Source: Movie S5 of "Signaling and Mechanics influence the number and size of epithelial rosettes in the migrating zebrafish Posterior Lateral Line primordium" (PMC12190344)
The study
The authors alter chemokine (Cxcl12a, also called Sdf1a) or Src kinase signalling in live zebrafish embryos, film the primordium, a group of about 140 cells that migrates under the skin from near the ear to the tail tip, and compare it with computer models. They ask how mechanics affects its rosettes, clusters of apically constricted cells.

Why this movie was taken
It is the standard control morpholino embryo, for comparison with cxcl12a knock-down. Top: cell membranes, apparently coloured by intensity (warm = brighter). Middle: nuclei, grey. Bottom: merge, membranes green, nuclei magenta. The markers are probably cldnb:lyn-egfp and cxcr4b:h2a-mcherry, the lines given in the methods. Spinning disk confocal. The stage was shifted by hand and images stitched, which probably explains the black areas. Clock apparently h:min, 00:00 to 10:45; 216 frames imply about 3 min each, though the methods say 5 min. Scale bar 50 µm.

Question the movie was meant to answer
How do the primordium and its apical constrictions behave over time in a control embryo?

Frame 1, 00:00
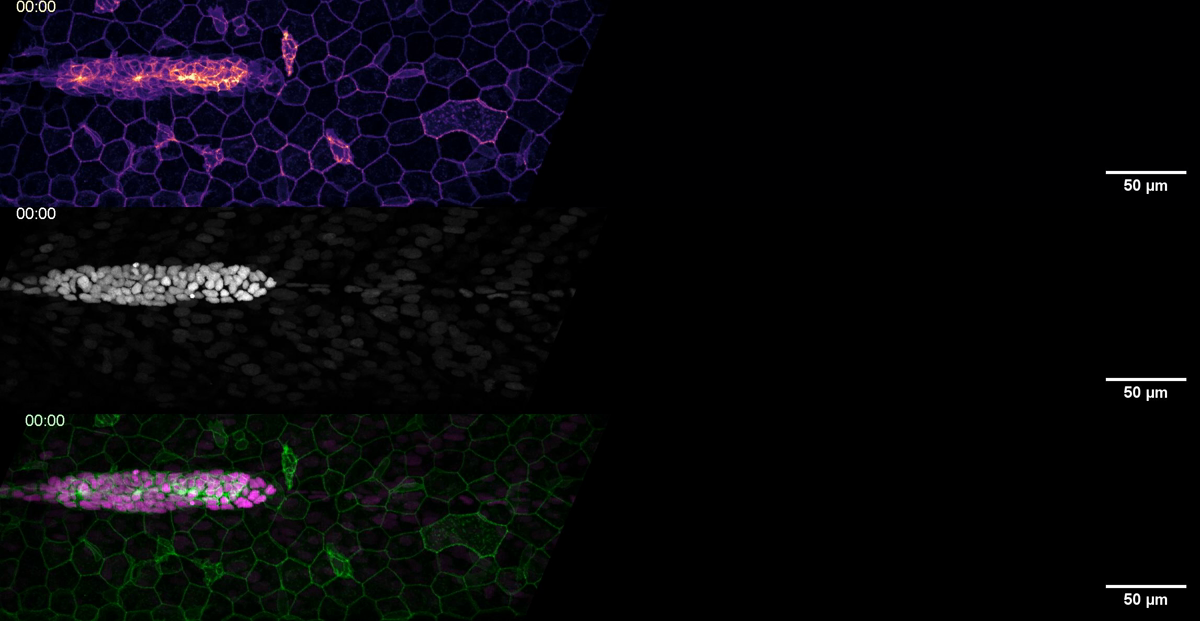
The posterior lateral line primordium is a cohesive group of about 140 cells that crawls beneath the skin toward the tail, building the organs of a water-motion sense as it goes. From other work, its cells follow Cxcl12a, laid down as a stripe along the horizontal myoseptum. Leading cells sense it through Cxcr4b, while trailing cells express Cxcr7b, which removes the ligand, so the group creates its own gradient. Wnt activity keeps the front more mesenchymal; Fgf signalling behind it drives cells to polarise and constrict their apices with actomyosin, forming rosettes that are later deposited as neuromasts. The study asks how pulling forces from migration affect that constriction, and this control embryo sets the baseline for reduced chemokine.

Here the primordium is already assembled and elongated, roughly 140 µm by 25 µm, its tip pointing tailward. Bright nuclei, consistent with cxcr4b-driven H2A-mCherry, pick it out from dim neighbours. The membrane marker concentrates at several foci along its axis, probably apical centres of rosettes where membranes converge, whereas the front few cells lack one. A thin strand of cells trails behind. Large polygonal skin cells overlie the path, with scattered small, bright cells that may be ionocytes. Migration itself cannot be judged from one frame.

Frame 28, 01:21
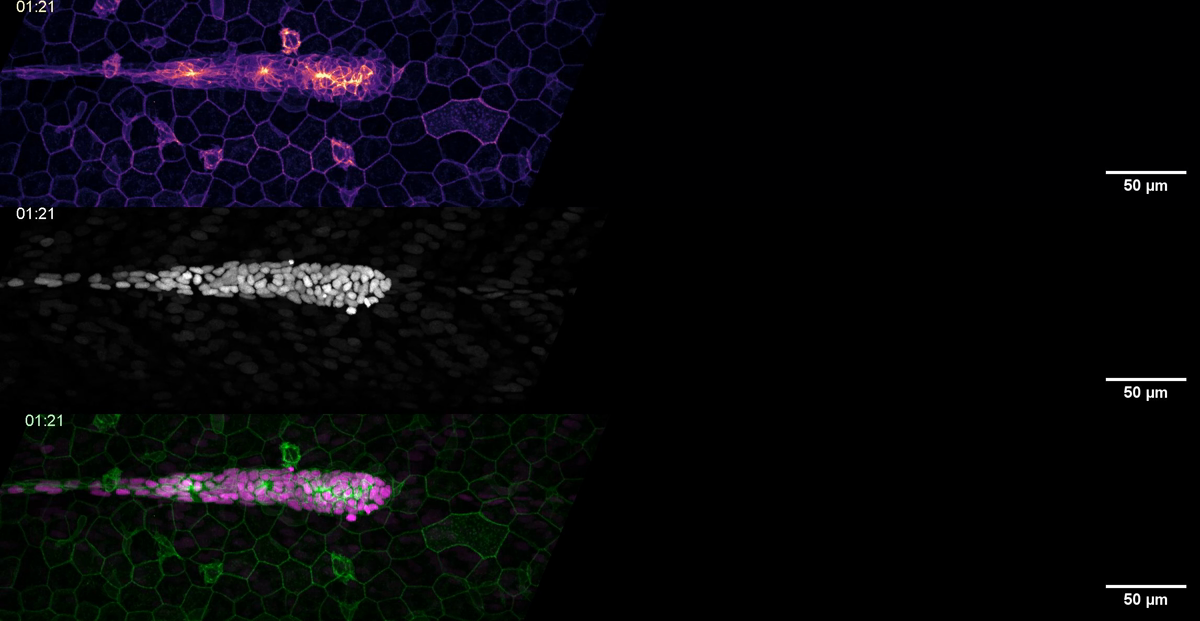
The primordium is now migrating tailward, but its leaders lose speed while its followers do not. Its front covers about 70 µm in 81 min beneath skin cells that stay in place, at about 1.2 µm/min in the first half hour and only about 0.5 by the end. The two rear rosettes keep to roughly 0.9 µm/min, so from about 00:30 the second centre closes on the tip (92 to 79 µm) and the front broadens. Drag from the rear should lengthen the group instead, so weaker leader traction or resistance ahead is more likely; these markers cannot tell which.

The rear end narrows into a single-file chain of stretched nuclei, likely future interneuromast cells drawn out as the body moves on. All three membrane foci travel with the group. The rear two sharpen into star-like centres with radiating membranes, as expected if apices keep constricting. The gap between these two grows from about 36 to 46 µm, nearly all of it in the first hour.

Cells also divide on the move. Near the rear, a chromatin plate splits by 00:24-00:27. At the front's lower flank, a cell bulges out, forms a plate by 01:06 and splits at 01:15, leaving one daughter outside the outline at 01:21. A probable ionocyte beside the path rounds up as the primordium passes, perhaps displaced by it.

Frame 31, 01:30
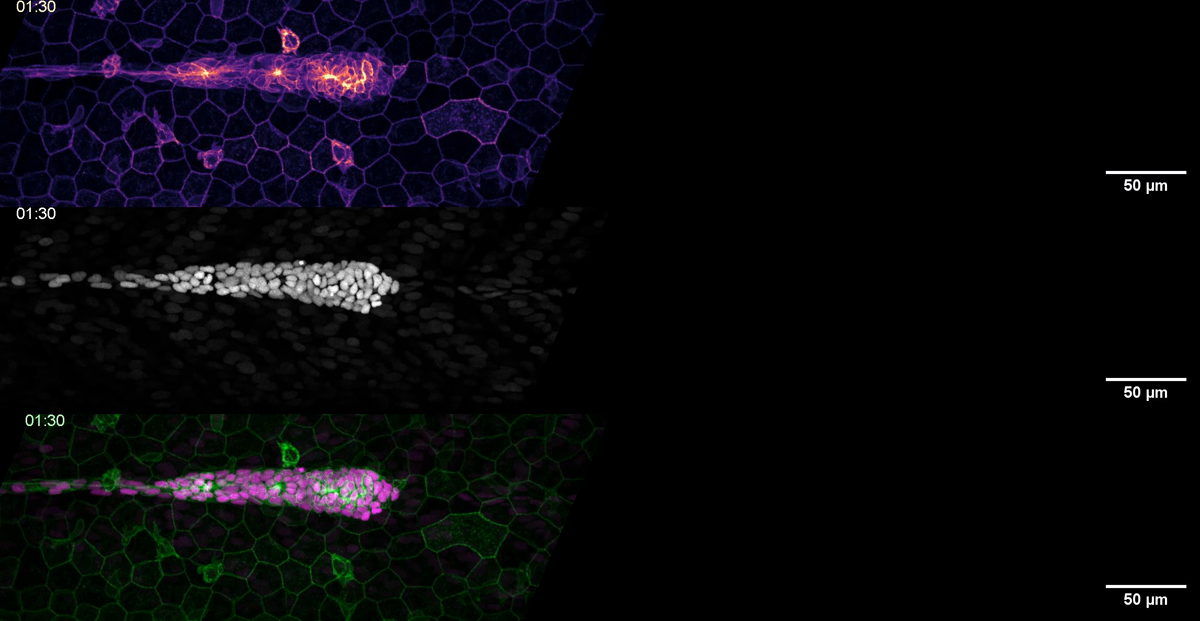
The primordium is still advancing, with its rear continuing to catch up with a slow front. Over 9 min the tip gains only about 4-5 µm (0.5 µm/min), while the two rear rosette centres move roughly 8-9 µm and the front focus about 4-6 µm. The body therefore shortens slightly and the rosettes draw a little closer to the tip. Probably the trailing cells, through their own traction or elastic recoil of stretched tissue, are pushing into leaders whose advance is resisted. Many nuclei just behind the tip now lie across the axis of travel, which fits lengthwise compression, though cell rearrangement could also do this.

The last rosette's gap from the next holds at about 45 µm, so the earlier widening does not yet lead to deposition; advance looks uneven instead.

Both rear centres stay compact, so their constriction survives the change in speed. Near the front, bright membranes form a broader network, perhaps from crowding or a rosette still assembling. The division at the lower flank finishes: the daughter that lay outside the outline settles back into the group as its chromatin decondenses, so a cell can round out to divide without leaving the collective.

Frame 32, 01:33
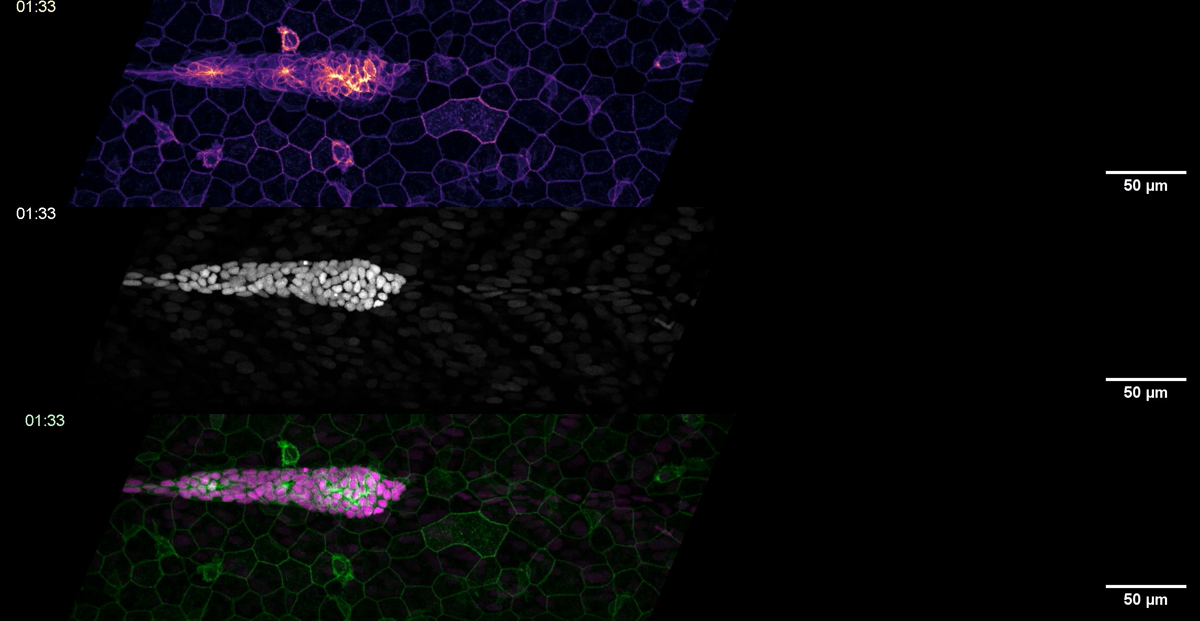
The primordium picks up pace and again moves as a unit. Its tip and the two rear rosette centres each advance roughly 4 µm past stationary skin cells in 3 min, about 1.3 µm/min, more than twice the front's rate in the preceding interval. The stage was moved between these frames, so any unrecorded pause would lower that figure.

Leaders and followers have nearly matched speeds, and the rear rosettes stay about 45 µm apart, so the rear's long gain on the front pauses here. Such uneven advance could come from leading protrusions gripping and slipping while cell-cell adhesion evens out the motion; protrusions are not resolved here. Both apical centres remain compact through it.

The trailing chain has left the field; it has not broken. Ahead, a row of dim, elongated nuclei lines the path where the chevron-patterned muscle tissue meets, probably the horizontal myoseptum that presents Cxcl12a. No new rosette or deposition is evident.

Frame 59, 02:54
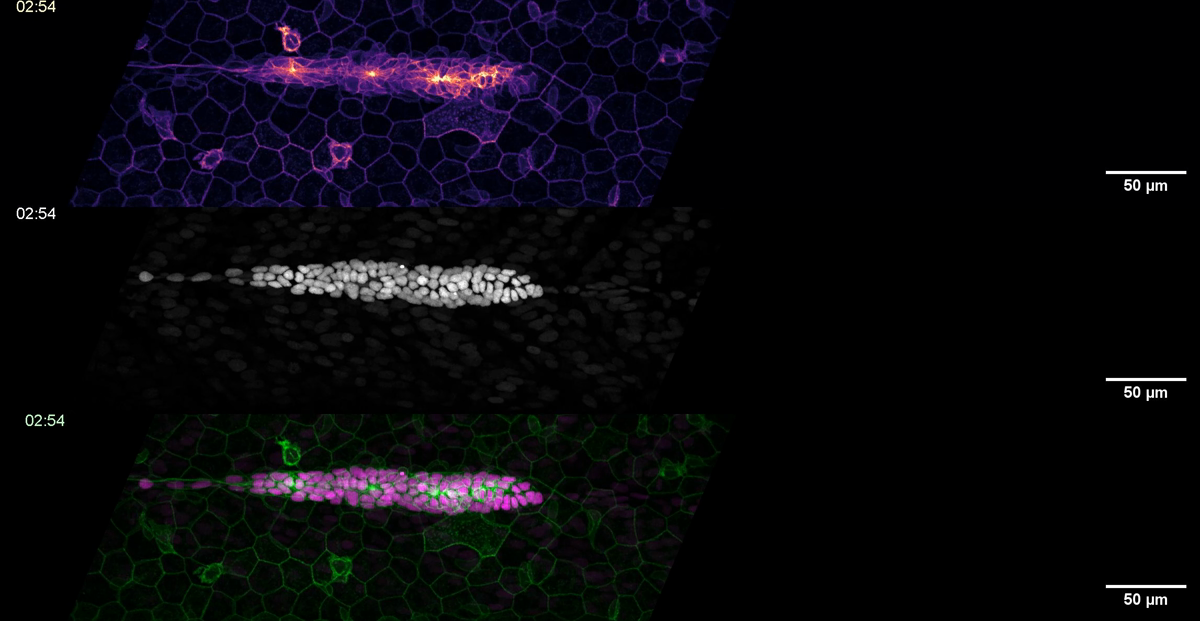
The primordium is now stretching as it migrates, mostly at its front, which makes room for another rosette. Over 81 min the tip advances about 85 µm (a fairly steady 1 µm/min) but the two rear centres only 51-54 µm, so the body lengthens from roughly 145 to 180 µm and its front bulge slims. The matched speeds noted at 01:33 were therefore brief.

Leaders taper ahead first, reaching a single-cell point around 02:00, and followers then fill in behind them. Probably leader traction draws the crowded front out while cells rearrange lengthwise.

The broad front membrane network condenses into an axial band, then resolves into a star-like third centre and a looser focus about 28 µm ahead, probably a nascent rosette; in other work, Fgf signalling drives this step. The rear centres stay compact and only slightly farther apart (46 to 49 µm), so deposition is not evident. Behind them the trailing chain thins and its nuclei spread apart.

Mitotic figures near the tip around 02:12-02:27 show leaders dividing during the advance.

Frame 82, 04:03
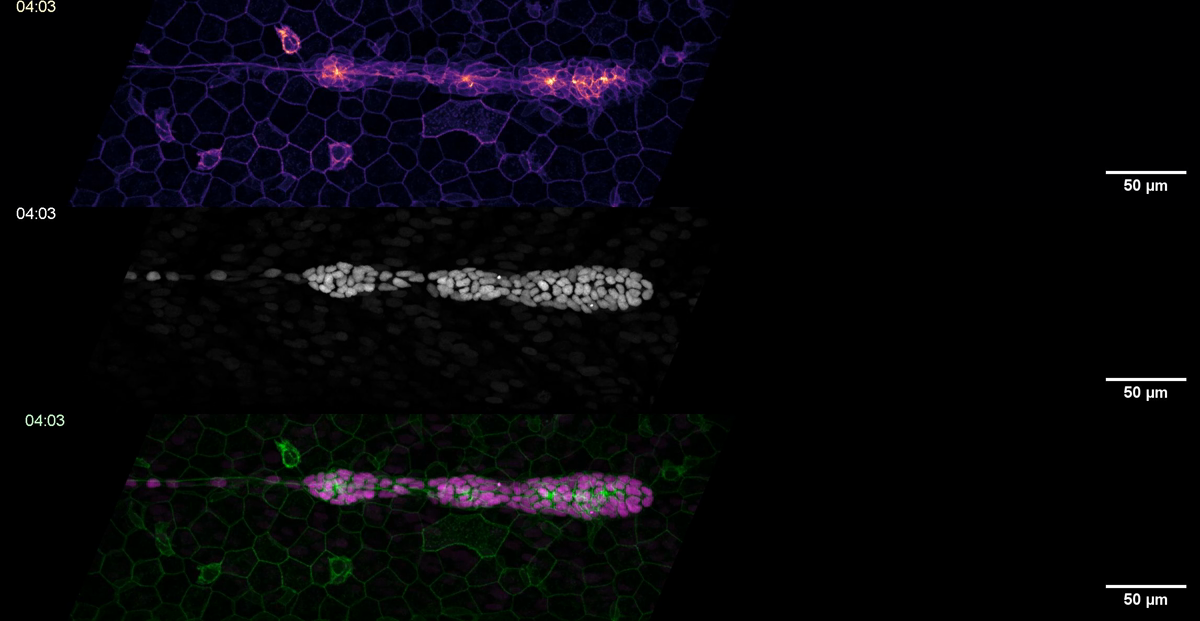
The primordium is now beginning to deposit its rearmost rosette as a proneuromast. This rosette's centre advances only about 28 µm in 69 min, slowing from roughly 0.6 to 0.2 µm/min, while the second centre moves about 60 µm and the tip about 69 µm. The gap between the two rear rosettes therefore widens from about 50 to 80 µm. A notch between them by 03:30 becomes a neck of a few elongated nuclei, probably prospective interneuromast cells, while the rosette rounds up behind it. It is still creeping forward and connected, so deposition is incomplete.

Probably its cells lose motility, since deposition is known to follow a progressive slowing of trailing cells (PMC1847803), while the group ahead draws out the link. From about 03:30 the tip also slows, from about 1.2 to 0.8 µm/min, but the third centre keeps to about 1 µm/min and gains some 7 µm on it. Drag through the neck should stretch the front rather than shorten it, so the leaders themselves have probably faltered. The rosette's apical centre persists, so constriction outlasts its fast migration.

A shallower waist ahead of the second rosette hints at the next boundary. Divisions in the front half around 03:18-03:39, and one inside the second rosette at 03:45-03:57, add cells without dispersing its centre. The frontmost foci remain unresolved.

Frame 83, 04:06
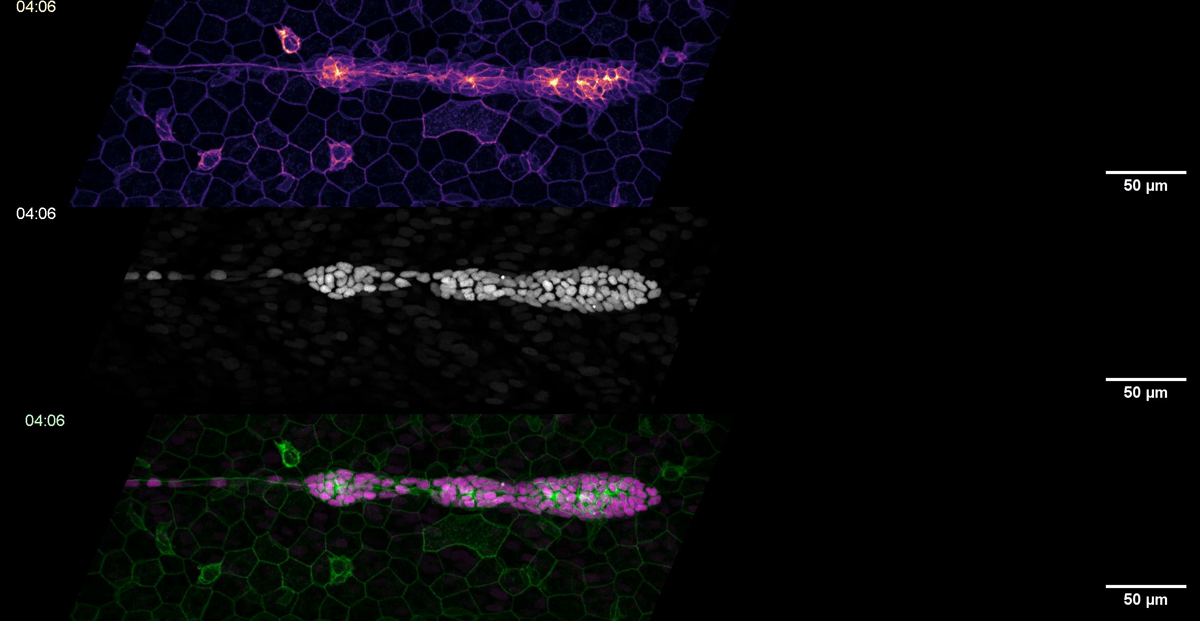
The primordium's front surges while the depositing rosette stays put, so the link between them takes up the difference. In 3 min the tip gains about 4-5 µm (roughly 1.5 µm/min) and becomes slightly more pointed, and the more forward rosette centres advance about 2-3 µm. The rearmost centre moves less than about 0.5 µm, so its gap from the second rosette widens again by a few micrometres. Given the stop-start advance seen earlier, one interval cannot show that the tip has recovered from its recent slowing.

In the neck, nuclei next to the rear rosette barely move, while the foremost is carried ahead with the second rosette. This graded displacement fits a link stretched between a resisting rear and a pulling front, although these neck cells may also be crawling.

All the established centres persist. The third looks more star-like and brighter, but one frame cannot separate stronger apical constriction from a focus change. Two tiny bright nuclear specks, probably chromatin from dying cells, travel with the group.

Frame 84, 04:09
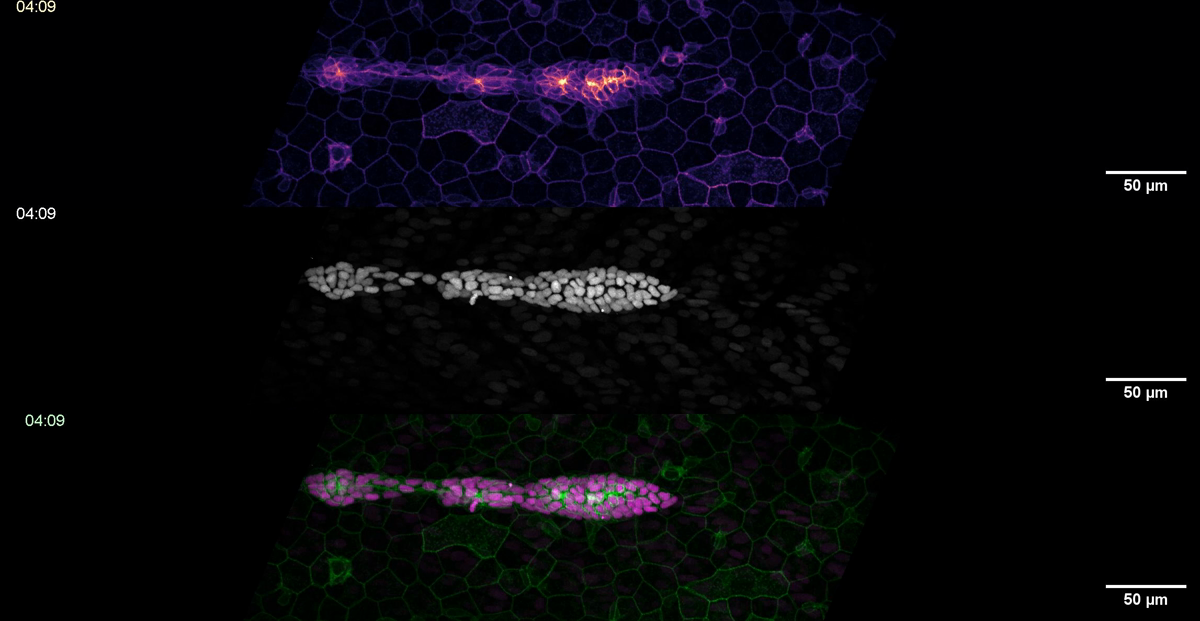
The primordium's leaders are pulling ahead of its rosettes while the rearmost rosette stays nearly fixed, so the group stretches at both its front and its neck. The leading nuclei advance about 8 µm and the very tip about 10 µm past stationary skin cells, but the second and third rosette centres move only about 5 µm and the rear centre less than 1 µm. The neck therefore gains another 4-5 µm. A tip speed near 3 µm/min is suspect because the stage was moved here and time may have passed unrecorded; the contrast between regions still holds.

The blunt front has become a wedge, its foremost nucleus elongated along the path. Probably leaders are extending and squeezing forward under traction, although rearrangement could contribute.

Rosette centres two and three remain compact, so apical constriction tolerates this stretch, while the frontmost foci remain partly merged. At the second rosette's flank, a cell whose chromatin was already clumped at 04:06 now bulges outward with its chromatin gathered into a bar, probably a metaphase plate seen edge-on.

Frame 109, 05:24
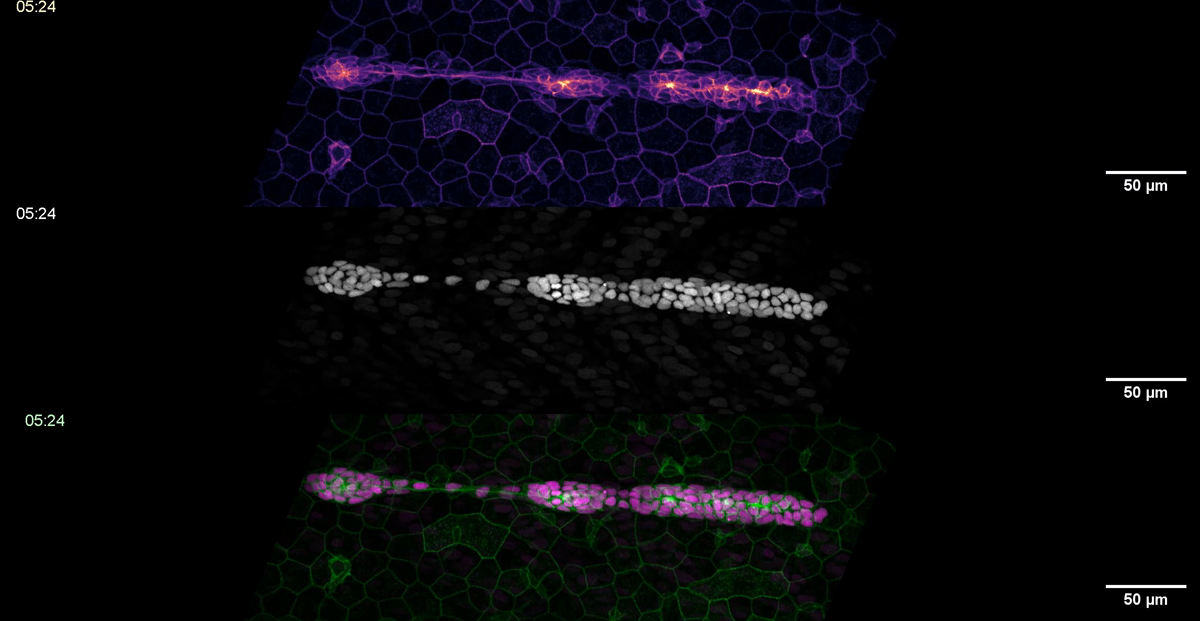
The primordium has essentially deposited its first rosette, whose centre moves only about 2 µm in 75 min, and is now starting to separate the next. The link to the deposited rosette stretches from about 87 to 137 µm into a continuous membrane strand with widely spaced, single-file nuclei, probably interneuromast cells. The tip holds a fairly steady 1.2-1.3 µm/min, so the still-attached link does not stall it.

Leaders outrun every rosette: the tip's lead over the third centre grows from about 72 to 96 µm. The second rosette slows from roughly 0.9 to 0.65 µm/min while the third speeds up after 04:45. Their spacing holds near 51-56 µm until 05:00, then opens to about 67 µm as the earlier waist becomes a new neck. Thus the deposition sequence probably repeats, with followers losing motility while the front pulls on.

The front slims and lengthens as its merged network resolves into two foci ahead of the third centre, probably a maturing rosette and a nascent one. The cell bulging from the second rosette's flank completes division: its plate splits at 04:15 and both daughters settle into the rosette by 04:21-04:27. Another division in the front group (plate 04:54, split by 05:00) and one inside the second rosette (plate 05:09, split by 05:15) leave the established centres intact.

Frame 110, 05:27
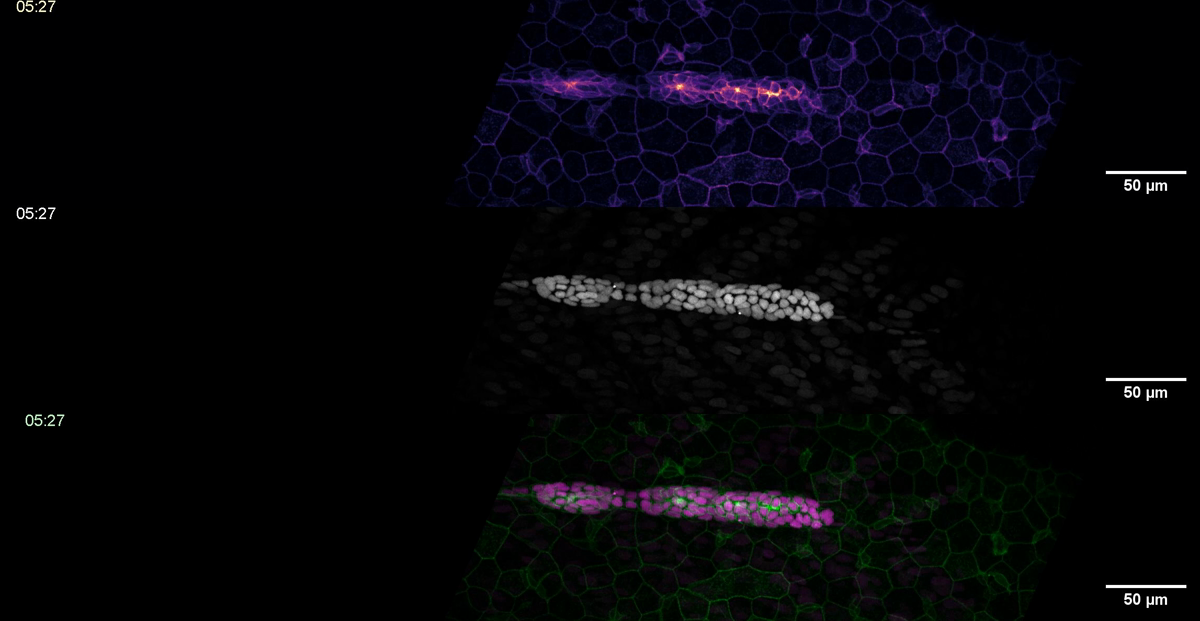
The primordium is still advancing as one body, but its rosettes now gain on the tip. Past stationary skin cells, the third centre moves about 6 µm and the second about 4-5 µm, while the tip gains only about 4 µm, so the front shortens slightly. The stage was moved here and time may have passed unrecorded, so only relative displacements are reliable. As at 01:30, followers probably push in, or stretched tissue recoils, when leaders slow; one interval cannot show a trend.

The second rosette moves unevenly: its rear nuclei advance roughly 3 µm but its front edge about 6 µm. This fits a group held by its trailing link and drawn forward by the new neck, although its cells may also be crawling. The neck itself barely lengthens.

The second rosette's apical focus keeps its star shape. Its dimming, beside that of its nuclei, probably reflects its new place near the field edge, not loss of constriction. The deposited rosette has left view, so its state is unknown.

